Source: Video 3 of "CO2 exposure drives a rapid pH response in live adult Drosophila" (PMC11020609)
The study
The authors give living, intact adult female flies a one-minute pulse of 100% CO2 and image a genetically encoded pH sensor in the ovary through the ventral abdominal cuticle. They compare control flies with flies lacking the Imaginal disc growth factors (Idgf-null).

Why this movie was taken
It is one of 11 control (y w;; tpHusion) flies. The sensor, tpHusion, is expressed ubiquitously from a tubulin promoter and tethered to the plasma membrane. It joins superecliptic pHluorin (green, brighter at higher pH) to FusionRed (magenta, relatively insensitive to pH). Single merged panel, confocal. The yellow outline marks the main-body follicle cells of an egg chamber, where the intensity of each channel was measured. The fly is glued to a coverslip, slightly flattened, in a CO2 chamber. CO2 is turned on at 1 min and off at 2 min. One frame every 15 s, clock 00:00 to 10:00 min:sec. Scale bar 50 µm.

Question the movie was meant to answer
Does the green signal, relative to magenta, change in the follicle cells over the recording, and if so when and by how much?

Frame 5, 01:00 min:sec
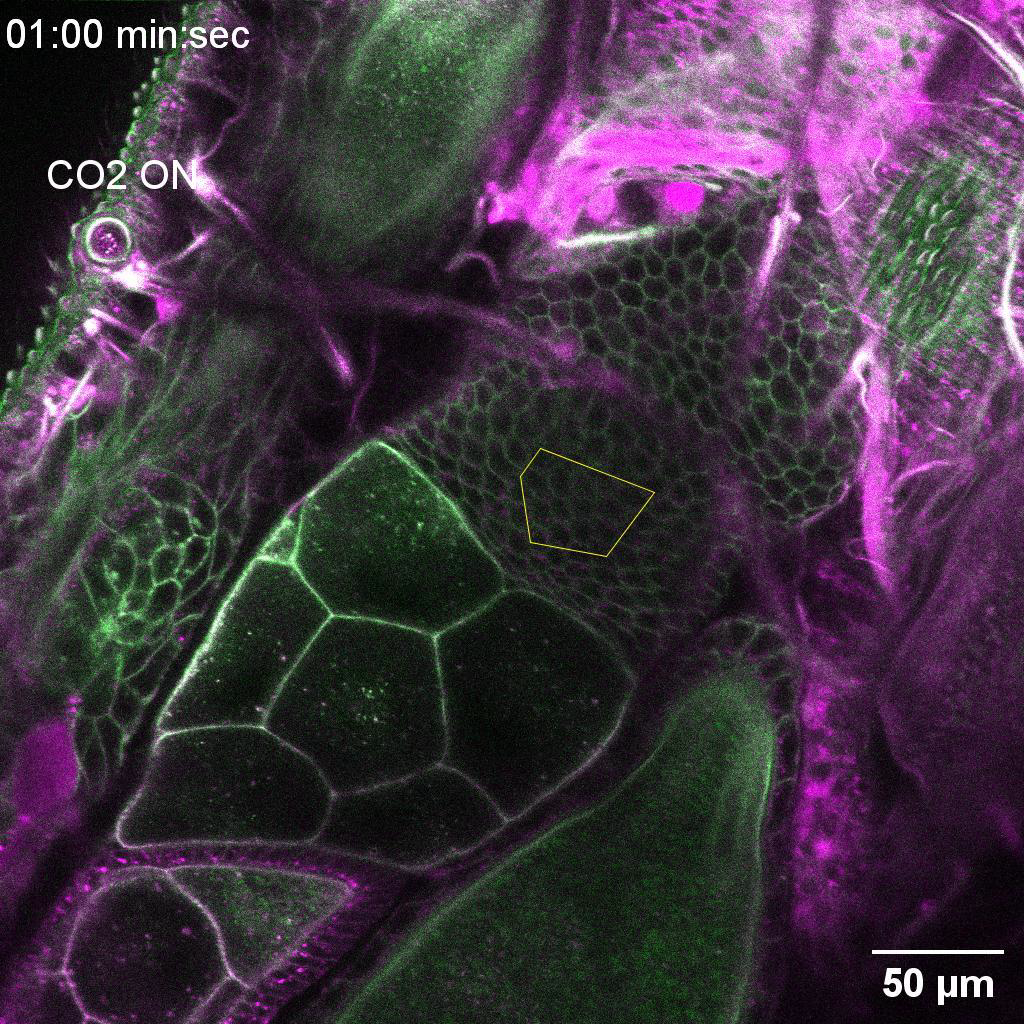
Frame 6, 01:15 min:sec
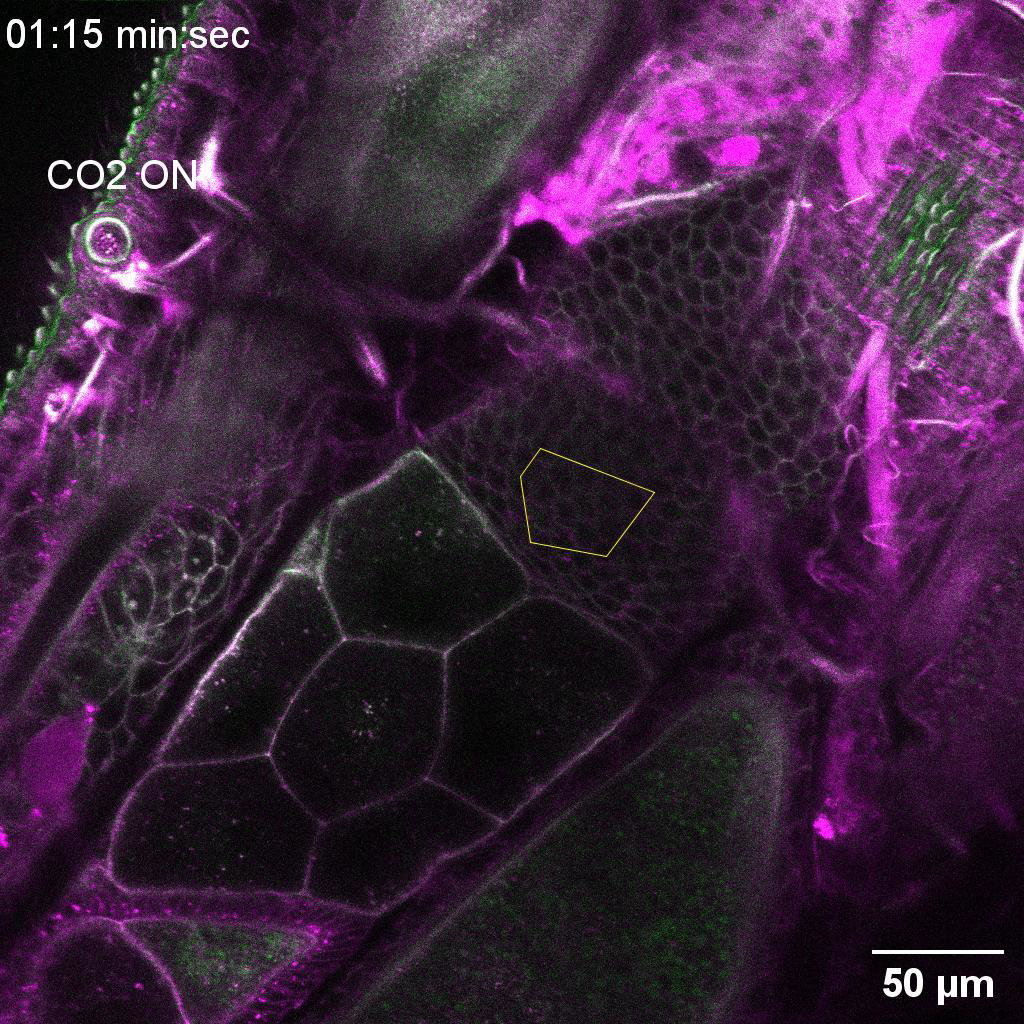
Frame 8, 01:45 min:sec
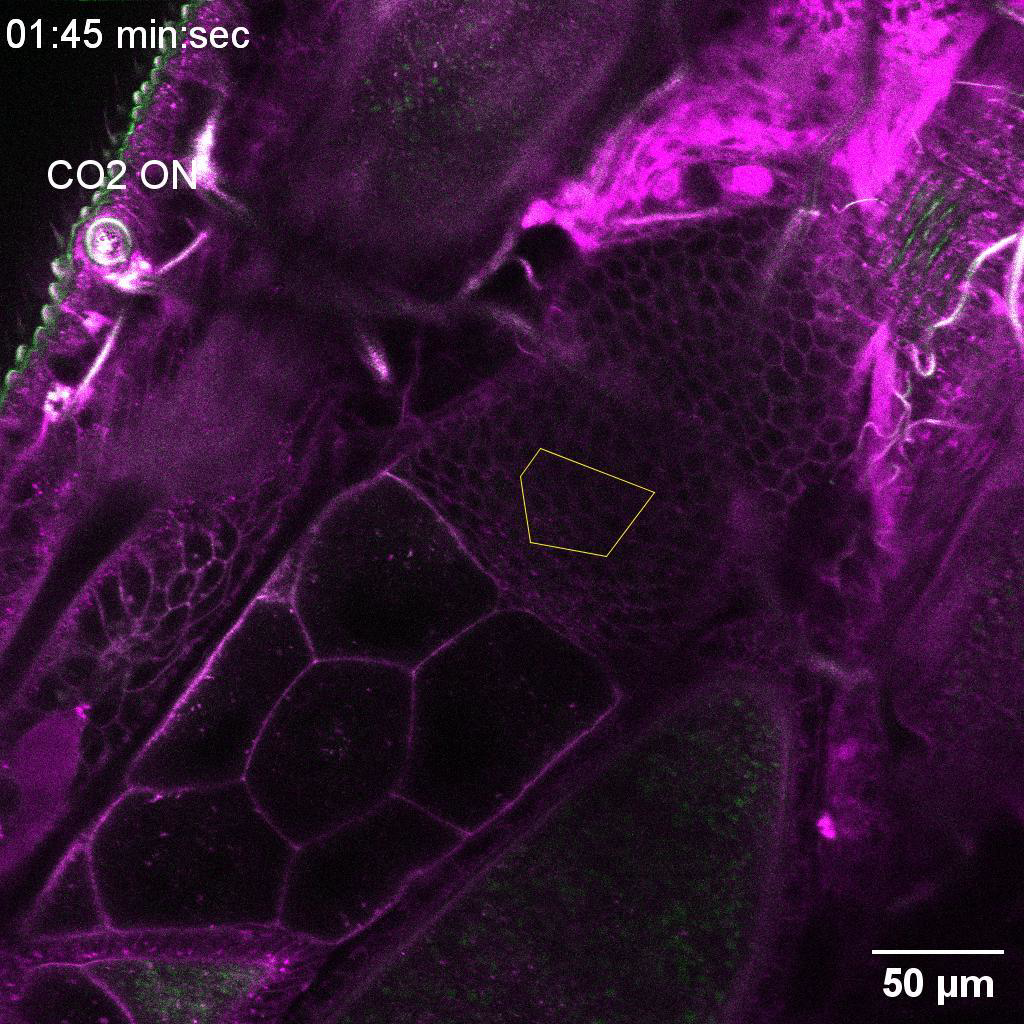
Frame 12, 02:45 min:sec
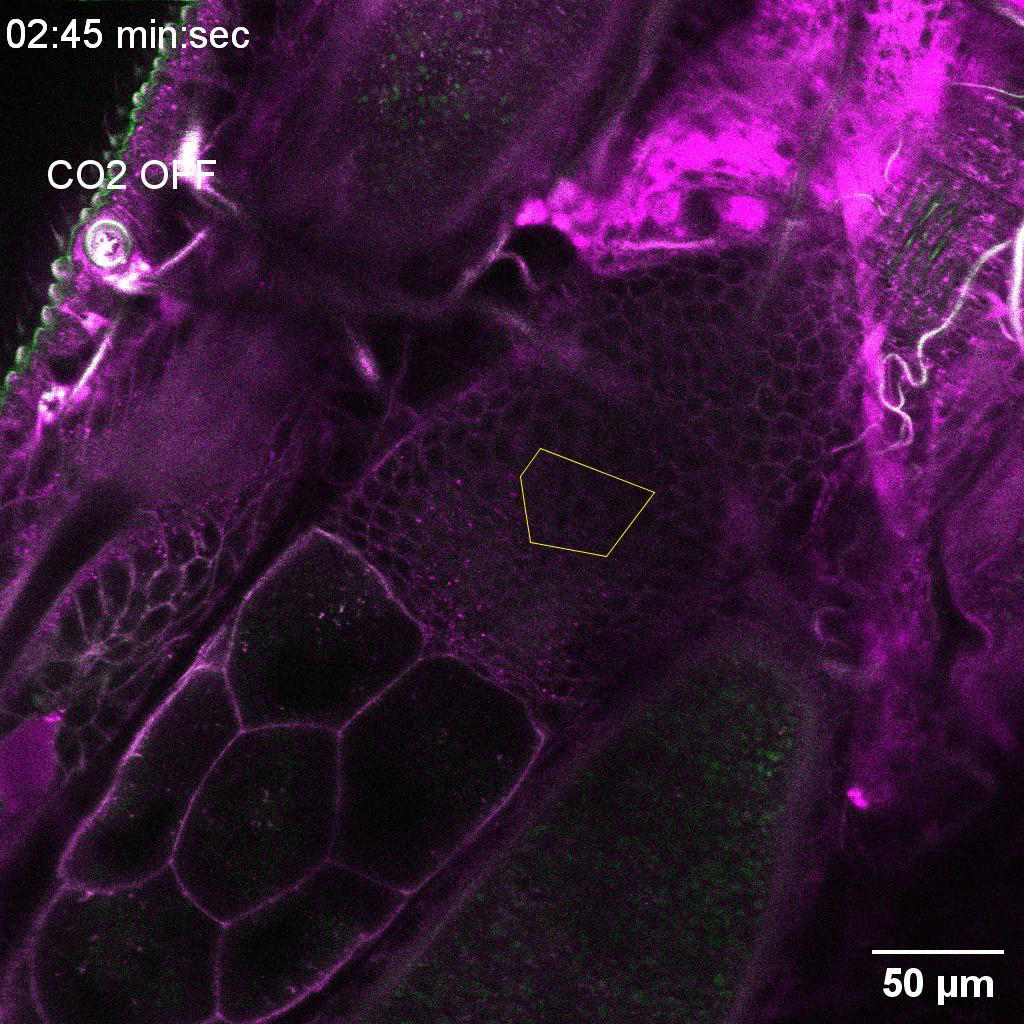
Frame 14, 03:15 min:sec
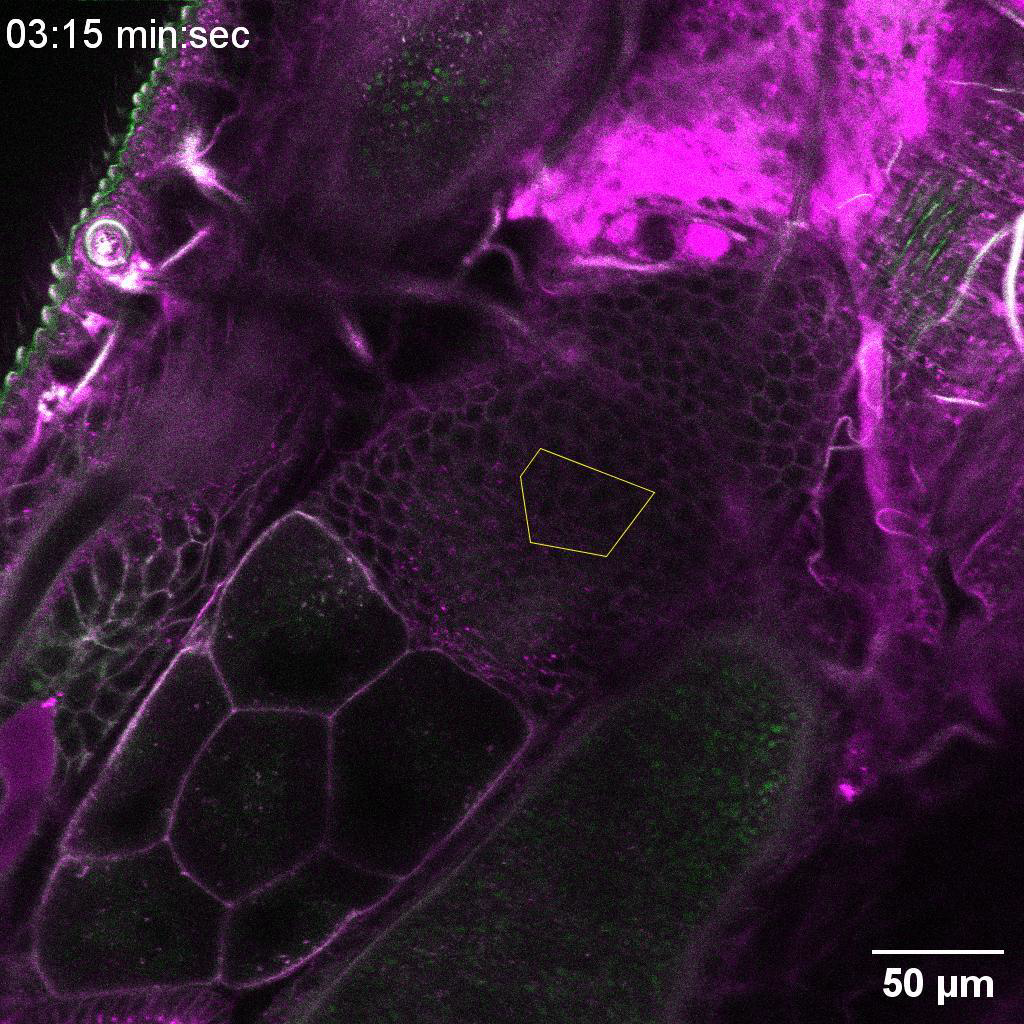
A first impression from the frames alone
A probable abdominal spiracle changes its interior late in the CO2 pulse and reverts about 1.5 min after shut-off. Seen: before CO2 and at 01:15 the ring has a dark lumen with a small FusionRed-dominated spot. From about 01:45 the lumen fills with bright structure, most clearly at 02:00 and 02:15. By about 03:30 it again looks like baseline, although the tissue around it is still acid. Known: CO2 opens insect spiracles, partly by direct action on the spiracle muscle. Inference: its place at the cuticle with tracheae converging on it suggests a spiracle whose valve moves or relaxes. An opening that is brief compared with the gas load could help explain why CO2 enters fast and leaves slowly. None of the notes describe it. A shift of focus as the body wall relaxes is the main alternative.

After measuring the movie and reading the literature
Spiracle-like ring fills because body wall moves
In one fly, a small ring in the skin, probably a breathing pore, looks as if it fills up during the CO2 pulse, but the skin around it shifts through the focal plane on nearly the same time course, so the movie does not show the pore opening or closing.

The decisive test, a z-stack through the ring during CO2 (with nitrogen and gas-only controls), does not exist here; and the one comparable ring elsewhere does not repeat the effect. What follows is one ring in one fly.

The ring lies in the body wall where bright tracheae converge. Its shape, size (about 16 µm) and place make an abdominal spiracle likely, but that is inference. Its dark, dotted interior really changes: lumen green is flat at about 70 through 01:15, reaches 100 at 01:30 and peaks at 183 at 02:15; magenta rises too, while background outside the fly is constant. Tissue pHluorin is falling then, so this is not a pH signal.

The first reader's timing needs correcting. Onset is 01:30, and at 03:30 some 65% (green) to 78% (magenta) of the rise remains. At 01:15 follicle cells had made 63% of their ratio drop with the lumen unchanged. A short opening that admits the gas and then shuts is not what the movie shows.

The alternative the reader named, a moving body wall, accounts for most of it. Cuticle bumps and outline that do not belong to the ring change section in the same frames. Cuticle above the ring correlates with the lumen at 0.98-0.99. In green it predicts the lumen almost perfectly on both rise and fall (monotone R2 0.998, gap -0.03), better than one cuticle patch predicts another (0.984, gap -0.19); follicle pH does worse (0.917). The ring itself loses about a pixel of radius and dims by about a tenth.

Results against this reading: in magenta the lumen is 0.15-0.21 brighter on the rise than on the fall at equal cuticle index, although cuticle patches agree to 0.03; and green shows a 0.18 gap against the cuticle below. Saturation and tissue signal limit these numbers. A small added valve movement is not excluded.

The cuticle section change appears in all four other movies with cuticle in view (S1, S4, S5, S8), all controls, with some patches jumping or drifting. The Idgf-null S13 had no cuticle edge. In S4 the wall moves but the lumen of its ring, of uncertain identity, does not fill. Whether muscle relaxation, swelling or a gas-induced focus shift causes the displacement is untested.

The source paper reports egg-chamber movements and spiracles only as the presumed entry route. Spiracle relaxation in gas is inferred from water loss under anoxia (PMC2092388); Bellymount uses CO2 to still the fly (PMC7004386). Verdict: a real image change, best explained as a plane-of-section artefact; valve action is not supported.

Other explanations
1. Spiracle valve movement or relaxation added to wall movement: about 10%. For: place, shape and tracheae fit a spiracle (inference); red-channel hysteresis beyond that between cuticle patches; fly spiracles react rapidly to gas (PMC2092388). Against: no valve lip can be identified; green lumen is predicted by cuticle (R2 0.998); 1 of 2 rings only (S4 lumen centre fell, green 25 to 20, red 50 to 41); most of the pH drop came first.
2. pH/sensor change in the lumen: under 3%. Both channels rise and the pattern changes.
3. Fluid entering or air pocket lost: about 3%; untested, no evidence for it.
4. Gain/display change: about 0; background stays at 7.4-8.5 green.
5. Whole-microscope focus shift rather than body movement: a sub-version of the best explanation, not separable. S1 glue brightness rose from 141 to 164 and was still 158 at the end, so it did not reverse with the pulse; it is not a usable focus reference.

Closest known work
PMC2092388 (opened, keyword passages) is nearest for physiology: in Drosophila under anoxia spiracle constrictors relax then re-constrict, inferred from water loss; says flies cannot fully close spiracles. Same: gas-driven spiracle response in this species. Differs: anoxia, respirometry, no imaging.
PMC7004386 Bellymount (opened, keyword passages) is nearest for method: CO2 suppresses midgut peristalsis and body movement in glued, compressed flies; shows tracheae reaching cuticular spiracles. Differs: no valve movement or wall displacement in the passages read.
PMC8546075 FlyVAB (opened, keyword passages): CO2 to reduce motility in ventral imaging; no spiracle result in the passages read.
Not opened, abstracts/openings only: PMC9159635, PMC8878836, PMC7239380.
What is left as new: at most the pulse-locked shift of cuticle through the optical section in 5 of 5 control movies with cuticle, which is a technical point. The searches found no imaging of an adult fly spiracle under CO2.

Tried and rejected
Lumen as pH signal: rejected. Gain change: rejected. Brief opening that gates CO2 entry and ends by 03:30: rejected, the lumen change follows most of the pH drop and lasts minutes. Lower-right trachea as focus reference: departs after f15. Edge trace at y 135-165 is unreliable (near caption and bristles) and below y 340 was uninformative, reading zero throughout. Loop in S8 is tracheal trunks passing through the plane, not a ring. Some cuticle patches are less clean than the rest: S4 top-left jumps at f5 and steps at f14; the S8 denticle patch dips at f5 and ends past baseline at about -0.25 to -0.29. S1 bottom-left "glue" mask includes tissue, so its index is not used.

